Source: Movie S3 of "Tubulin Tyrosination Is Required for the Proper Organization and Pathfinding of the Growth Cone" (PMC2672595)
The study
The authors compare precerebellar neurons from wild-type mouse embryos and from embryos lacking tubulin tyrosine ligase (TTL), the enzyme that puts the last tyrosine back on alpha-tubulin. They ask what this tubulin modification does in growing axons and their growth cones.

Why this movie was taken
It is the wild-type reference for neurons at the border between a rhombic lip explant and the surrounding collagen matrix. E12.5 hindbrain tissue was electroporated with GFP, so single neurons are bright on a dark background. The explant was cultured in collagen facing cells that secrete Netrin-1, and filmed from the second day of culture on an inverted microscope (20x or 40x objective). Single panel, grey scale. The printed clock runs from 00:00 to 04:41 (read as h:min), about one image every 10 min. No scale bar; the explant edge and the Netrin-1 source are not marked in the frames.

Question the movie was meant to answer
How do a wild-type neuron's leading process and its tip behave at the explant border, in shape, number of processes and direction?

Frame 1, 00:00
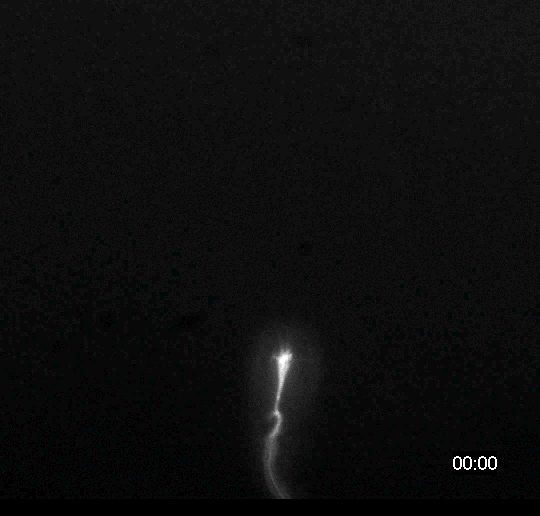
A precerebellar neuron is steering a single leading process, tipped by a compact growth cone, near the edge of its explant. In the embryo these neurons leave the rhombic lip and travel tangentially toward the ventral midline, drawn partly by Netrin-1, with the nucleus later following the process. In growth cones generally, actin-rich filopodia and lamellipodia sample the surroundings, while microtubules extend from the shaft and stabilise the side that will advance. TTL keeps a pool of alpha-tubulin tyrosinated; in other cells this favours binding of plus-end proteins such as CLIP-170 and action of depolymerising kinesins, keeping microtubules dynamic. This wild-type neuron shows how shape, process number and heading behave when that cycle is intact.

At the start the neuron is polarised: its shaft widens into a wedge-shaped growth cone bearing a few short, splayed protrusions, probably filopodia, at the front and sides. GFP fills the cytoplasm, so the bright tip probably reflects its greater volume, not microtubule state. Behind it the shaft thins to a kink with a small side projection, possibly a past turn, an obstacle in the collagen or a nascent branch. The cell body lies out of view, and one frame cannot show whether the tip is advancing or paused.

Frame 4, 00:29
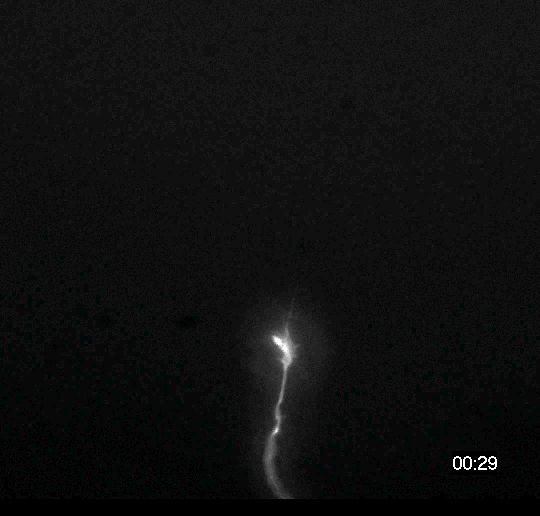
The growth cone is searching more than travelling: it keeps replacing its protrusions while its body creeps forward. By 00:09 the blunt wedge has opened into a short fork; by 00:19 a long, thin process reaches out sideways. That process is gone by 00:29, when another fine one points ahead and a thick, bright lobe leans to the opposite side from the earlier side process. Such turnover within one or two 10-min intervals fits actin-based filopodia extending and retracting. The lobe has gathered cytoplasm and may be a candidate new heading, but GFP cannot show whether microtubules have entered it.

Behind the cone, the wedge has narrowed into a thin shaft and the kink has largely straightened, as expected if the cone is gripping the collagen and pulling the shaft taut, although shaft relaxation could look similar. The kink's side projection did not grow, which weakens the nascent-branch reading; the neuron still has one leading process.

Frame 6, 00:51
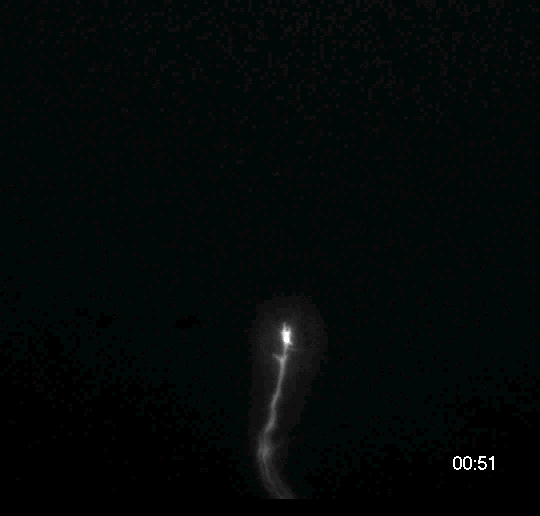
The growth cone has dropped its sideways lean and gathered again on the shaft's axis, and it has tried a forward step and given most of it back. By 00:39 the bright cytoplasm lies straight ahead as a narrow rod tipped by fine protrusions, and the front has reached clearly beyond its 00:29 position; whether the tilted lobe swung round or withdrew and refilled the forward process cannot be told at this sampling. By 00:51 the front has drawn back over roughly two thirds of that gain, while the bright cytoplasm has barely moved. The front has therefore retracted onto a nearly stationary core, leaving a compact knob with short frontal spikes and a faint side filament. Protrusions that found no firm grip and were pulled in by actomyosin would do this, but the movie does not report force.

The cone's former base has become thin shaft, marked by a short side spur that stays nearly in place through 00:51. This resembles consolidation, in which the rear of a cone narrows around bundled microtubules; the spur is probably a leftover filopodium still attached to collagen. The shaft buckled again at 00:39 and was straighter by 00:51, so its earlier straightening was not a steady tightening; tension probably fluctuates.

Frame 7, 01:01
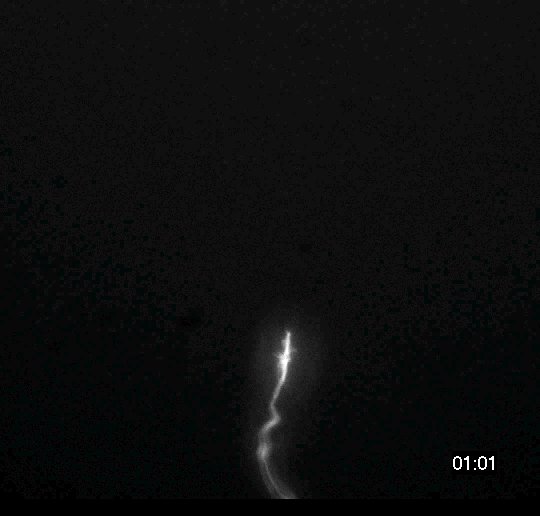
The leading process goes on giving back ground: its tip sits behind its 00:51 position, which was already behind the 00:39 one, while the shaft behind has folded into a sharp zigzag. The shaft's thick bend nearer the explant has hardly moved. The fold takes up only part of the lost distance, because the visible path from that bend to the tip is also about 5% shorter. So the front probably lost grip and was drawn back, with some shaft buckling and some shortening or sliding back toward the explant. Actomyosin contraction could do this, bending a microtubule bundle that has not had time to shorten; shaft pushed in from behind could add slack, and bends out of the focal plane would make the process look shorter than it is.

The cone has also changed from a compact knob into a spindle with one slim forward process. Its brightest cytoplasm now lies farther back, near the old side spur, with short protrusions on both sides. The thin segment I read as consolidating has thickened again, so that narrowing was reversible. The neuron keeps one process and roughly its heading, so this is a setback, not collapse.

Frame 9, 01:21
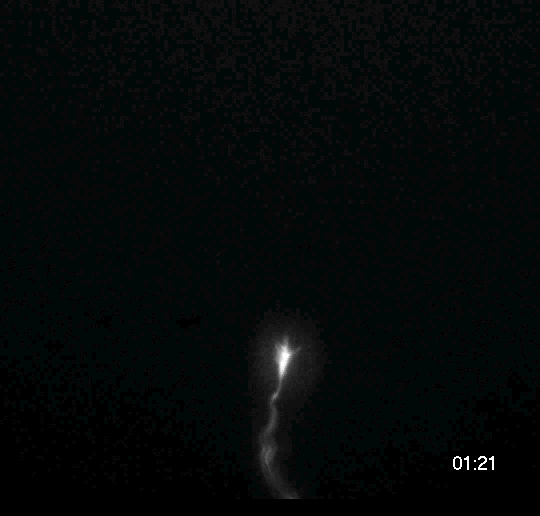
The growth cone has split its front and then reunited it while the process keeps shortening slowly, so the neuron is reorganising its tip during a retreat. By 01:11 the spindle has become a fork with two bright lobes of unequal length and a fine filament on the side of the longer one. By 01:21 cytoplasm is gathered into a single wedge with short spikes, much like the opening shape. Probably neither lobe was stabilised, and actomyosin contraction drew them together, though lobes filling in between would look similar. The brief fork did not become a branch.

The shaft's zigzag had largely relaxed by 01:11 while the tip moved slightly back, so forward pulling cannot explain the straightening. The slack was probably shortened or drawn back toward the explant, since the visible path is shorter, though some may have bent out of focus. A smaller kink just behind the cone at 01:21 shows that tension is still uneven. The retreat has slowed by 01:21, after costing most of the ground gained up to 00:39; the heading is roughly unchanged.

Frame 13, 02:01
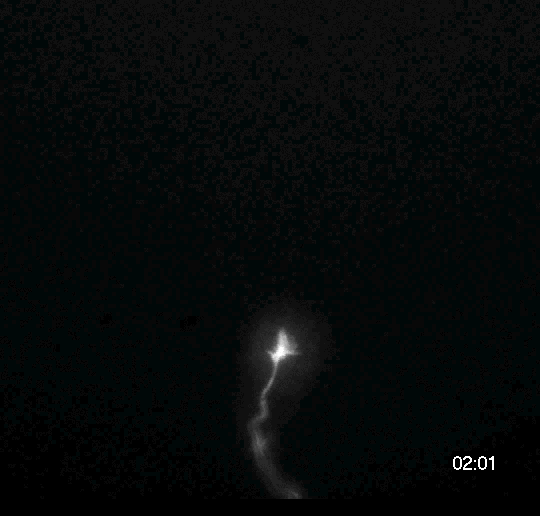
The growth cone spends most of this interval rebuilding its front in place, then resumes a small advance. At 01:31 it has a slim forward finger, by 01:41 a broad fan, and by 01:51 a compact knob with several short frontal spikes and a side filament. The tip gains almost nothing until 02:01, when a new forward lobe carries it modestly beyond its 01:21 position, with spikes on both flanks and a faint, probably lamellipodial web on one side. The cone's base moves forward before the tip does, leaving a longer thin shaft behind it; this fits renewed consolidation, although the earlier narrowing reversed.

The kink beside the cone smooths by 01:51, but farther back the shaft remains crooked and bows more to one side. The front may be pulling locally while slack persists behind, perhaps fed by shaft pushed from the explant. The neuron has kept one process and nearly its original heading throughout.

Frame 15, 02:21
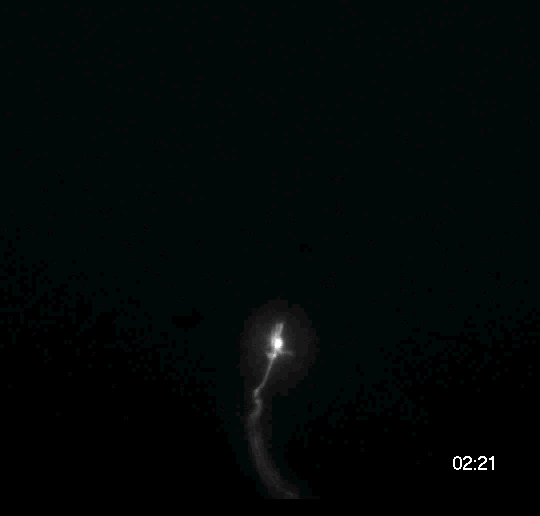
The growth cone takes a small step by protruding first and filling afterwards. By 02:11 its forward lobe has thinned and lengthened, ending in a slightly widened tip, while the brightest cytoplasm stays back among the side spikes. By 02:21 the tip has gained no more ground, but that bright mass has rounded up and moved forward past the spikes, which stay almost in place and now flank the cone's rear. This sequence fits actin-driven protrusion followed by engorgement, when microtubules and organelles typically enter the new front; GFP shows only the cytoplasm. The stationary spikes are probably still attached to collagen, as the earlier spur seemed to be.

Just behind the cone, the thin shaft has straightened, consistent with forward pull, but a sharp kink persists farther back. The thicker shaft beyond it now follows a smoother curve, so slack has shrunk or shifted there, or left focus. The neuron still holds one process and its heading.

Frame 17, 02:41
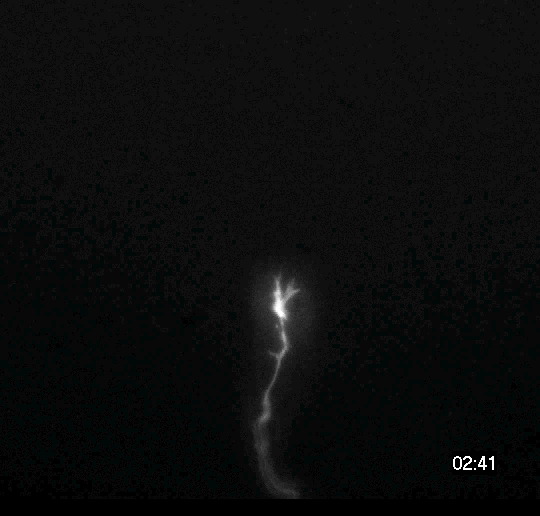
The growth cone has made its largest step so far, nearly all of it after 02:31, and has left new shaft behind. By 02:31 its bright mass has stretched into a spindle with a fine filament ahead, and the tip has barely gained. By 02:41 both tip and cone body lie well forward, while the rear side spur has stayed in place, so the process truly lengthened. The thin stretch between spur and cone was cone territory at 02:21, which fits advance followed by consolidation.

This new shaft bends where the opposite flank spike stood, so an adhesion there may have held it sideways. The older kink farther back has softened, consistent with forward pull, although slack fed from behind could also have helped.

The front has opened into a fork, with one forward arm and a splayed side arm that is itself divided. Faint parts show more readily in this brighter image. Earlier forks reunited, so this may be search rather than lasting branching; one leading process remains.

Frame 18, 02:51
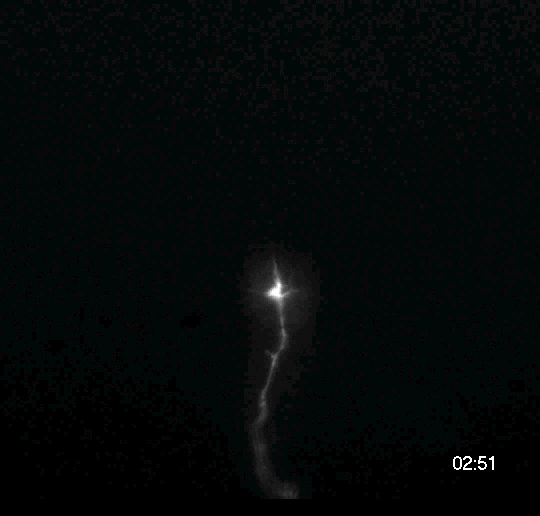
The growth cone has resolved its fork in favour of the forward arm and taken another clear step, so the branching was search, as suspected. The divided side arm has shrunk to a fine filament, while the bright cytoplasm has moved forward into a compact wedge behind a single tapering front process. The filament's end lies close to where the side arm ended, and the cone has drawn level with it, so the arm now points sideways. A tip held in the collagen while the cone advanced and drained cytoplasm from the arm would explain this, though a new filopodium in the same place could look similar. Another fine filament reaches out on the opposite flank.

The old side spur has barely moved, so the thin shaft ahead of it has lengthened again. The older kink behind it is straighter, consistent with forward pull from a well-anchored cone. Two successive steps suggest the neuron has passed from pausing to sustained growth, still with one process and nearly the same heading.

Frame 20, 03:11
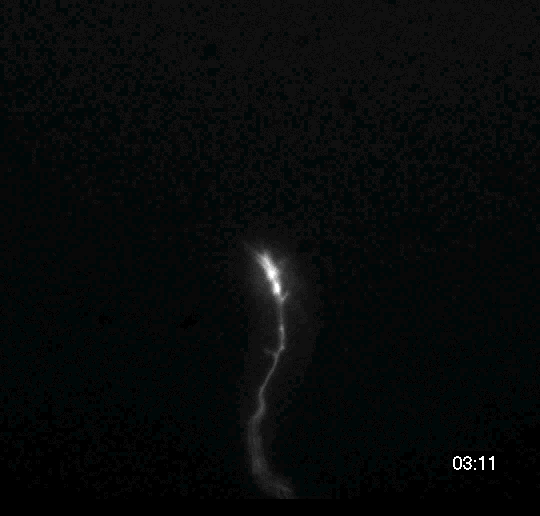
The growth cone has advanced again while swinging its axis away from the old side arm, its clearest change of heading so far. By 03:01 the slim front process has given way to a rod of bright cytoplasm with a small frayed front, and the farthest tip has gained nothing. By 03:11 the cone has stretched into a long, tilted spindle, with a fine filament, probably a filopodium, reaching farther in the new direction.

The side arm's tip stayed nearly in place through 03:01 as the cone moved past, supporting the idea that it was anchored; by 03:11 it has shortened to a spur at the cone's rear. Uneven grip across the cone could produce this turn, as could a response to Netrin-1, but the source is not marked. The older spur still holds its place, and the shaft ahead of it has straightened, consistent with forward pull. Waviness returns farther back, so tension is not uniform. The neuron keeps one leading process.

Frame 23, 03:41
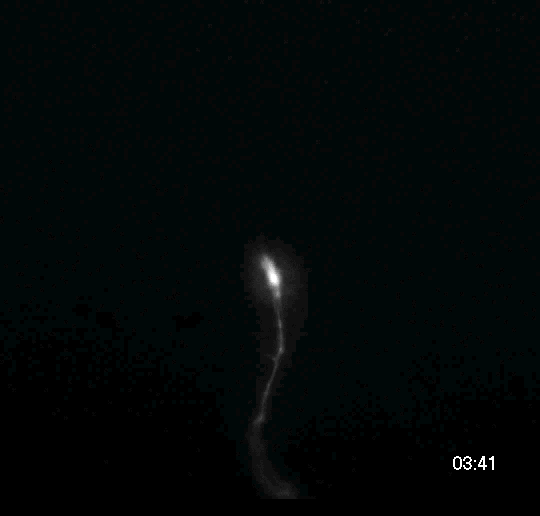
The growth cone has stalled again and drawn its front in, so the sustained growth I suggested at 02:51 has not lasted. By 03:21 it tapers to a slim forward process along the new heading; by 03:31 that process has widened into a leaning lobe, so cytoplasm probably filled it without carrying the tip forward. By 03:41 the front has shortened into a compact, smooth rod, while the brightest cytoplasm has stayed nearly in place. This looks like withdrawal of the front rather than retreat of the whole cone. The old side arm is a faint stub at 03:21 and cannot be followed clearly at 03:31 or 03:41. No filopodia are clear at 03:41 either, though this dimmer frame could hide fine ones.

Farther back, the shaft's waviness straightens by 03:31 without tip advance, so slack was probably taken up by shortening or tension from behind. A sharp bend remains nearer the explant. The turned heading and single process persist, so the neuron is pausing without losing polarity.

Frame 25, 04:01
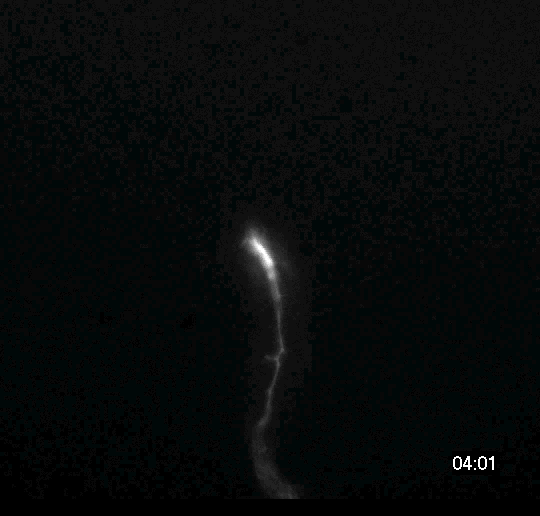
The growth cone has left its pause and is advancing again, turning further the way it began at 03:11. By 03:51 it has pushed out a pointed front while its rear cytoplasm stays put. By 04:01 the front has moved on by a similar step, the bright cytoplasm has followed, and the rear tapers into shaft. This again fits protrusion followed by filling and consolidation. The small fork at the front at 04:01 shows that probing continues.

On the outside of the turn, a filament points obliquely forward at 03:51. By 04:01 it is faint and swept sideways as the cone passes, probably because its end was held in collagen. A tiny spike farther back sits where the old side arm stood and is probably its remnant.

The older spur also stays put; it looks clearer, but the frame is brighter, so branching is not established. Behind it the shaft wrinkles at 03:51 and partly straightens by 04:01, so slack and pull coexist. One leading process persists.

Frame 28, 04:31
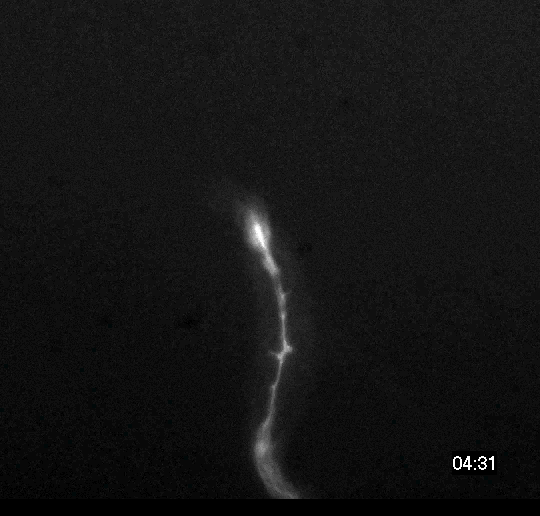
The growth cone has paused to spread and search, then taken another clear step. By 04:11 its slim front has splayed into several spikes on both sides, the bright cytoplasm has rounded up slightly farther back, and the tip has gained nothing. By 04:21 the spikes have merged into a tapered front, perhaps because one direction won grip, and the bright cytoplasm has already moved forward. By 04:31 the tip has made the larger part of its own gain, with little further movement of the bright mass. The front looks softer from 04:21 on, so it may be tilting out of the focal plane; the haze ahead at 04:31 could be a thin lamellipodial veil or just that blur. The bright mass points closer to the original line than at 04:01, so the turn has not steepened.

The tiny spike on the outside of the turn has stayed put while the cone body narrowed and moved ahead, again fitting consolidation around an anchored remnant. Opposite the older spur, the bend carries a small knob that stands out more from 04:21; with the brighter image, it is not evidence of a branch. One leading process persists.

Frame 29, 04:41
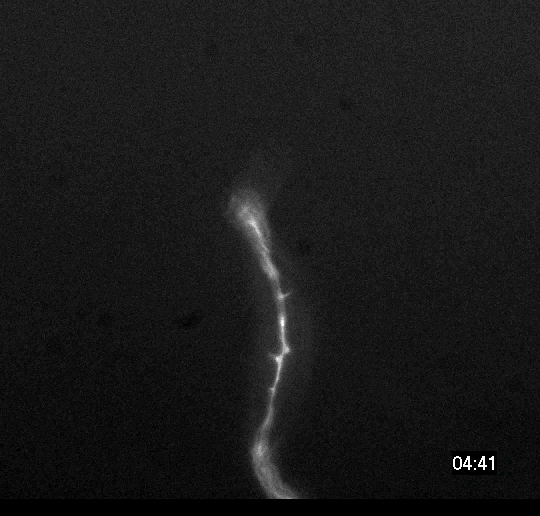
The growth cone ends the movie with little certain advance, because its front is probably leaving the focal plane. Its compact bright mass has given way to a broad, soft fan with a narrow brighter streak through its rear, and the cone now holds about half the light, relative to the shaft, that it held at 04:31. A cone that simply flattened would spread its GFP without losing much of it, so blur is the likelier main cause, although real spreading into a thin periphery around a thicker core cannot be excluded. The faint haze ahead lies on the outside of the turn instead of the inside; it may be a veil testing another direction or light from the unfocused front. The shaft's spikes stay sharp, so the loss of focus is confined to the distal part, as when a tip climbs or dives through collagen.

The spur, knob and tiny spike hold their places along the shaft, still behaving as anchored remnants. A bead between knob and spike is the brightest spot in view mainly because the cone has dimmed; relative to the shaft it is no brighter than the bead seen nearby at 04:31, so it gives no evidence of cargo collecting. Over the whole movie, this wild-type neuron has kept one leading process, extending it in steps with pauses and one early retreat and resolving each fork, with a modest turn.

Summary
This wild-type precerebellar neuron extends one leading process by repeated search, protrusion, filling and consolidation at its growth cone. The cone exchanged short protrusions and moved forward until 00:39, then lost most of that ground by 01:21 in a slow retreat, during which the shaft folded into a zigzag (01:01) and the cone forked and reunited. It rebuilt its front in place until a small step at 02:01 and protrusion followed by filling at 02:21. The largest step came at 02:41, with another at 02:51. The cone swung its heading by 03:11, stalled as a smooth rod by 03:41, and advanced again at 04:01 and 04:31. At 04:41 it looked like a broad, soft fan, probably because its front left the focal plane. Thin shaft with stationary spurs was left where the cone had been.

Actin probably drives the probing, while microtubules probably stabilise the chosen side. TTL would keep those microtubules tyrosinated and, judging from other cells, dynamic: CLIP-170 binding at plus ends falls without TTL (PMC3303835), and detyrosination suppresses the depolymerising kinesin MCAK (PMC7147099). GFP fills the cytoplasm and shows neither polymer.

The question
The movie answers partly. Shape and process number in view are clear. The tip is a small, changeable growth cone: wedge at 00:00, spindle at 01:01, fork at 02:41, rod at 03:41. One leading process persists in every frame. Forks lose their second lobe or most of its cytoplasm within 10 to 20 min; the 02:41 side arm lingers only as a spur, and spurs never grow into branches. The cell body stays out of view, so other processes there cannot be excluded.

Heading is nearly constant until about 02:51, then turns gradually (03:11, 04:01), and the cone points closer to the original line again at 04:31. Whether this follows Netrin-1 is not answered, because the source is unmarked. The paper's TTL-null movie at the explant border shows a process that keeps several branches at once, unlike this one, but one cell of each kind cannot establish what tyrosination contributes.

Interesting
1. Spurs stay put along the new shaft where the cone passed, and one flank spike's place marks a lasting bend (02:41 to 04:41). They may be filopodia still attached to collagen that fix the path. Their fixed position is clear; adhesion is a guess. Test: label F-actin and integrin, image the collagen fibres, and cut single spurs with a laser to see whether the shaft straightens.

2. The shaft buckles and straightens out of step with tip advance: it folds at 01:01 while the process shortens, relaxes by 01:11 as the tip still slips back, and straightens by 03:31 without forward gain. Contraction, loss of grip, or shaft pushed from or drawn toward the explant could each contribute. The mismatch is fairly sure, though bends out of focus could mislead. Test: film in 3D with microtubule fiducials and inhibit myosin II or dynein.

3. Most net growth comes after a long unproductive search: the tip ends the first two hours only slightly ahead of its start, then one interval (02:31 to 02:41) supplies over a quarter of the ground gained by 04:31. Firm adhesion or microtubule entry might trigger such steps, but nothing here reports either. Test: film cones faster and in 3D with actin, microtubule and adhesion markers, which would also show whether the final fan is real or only blur.

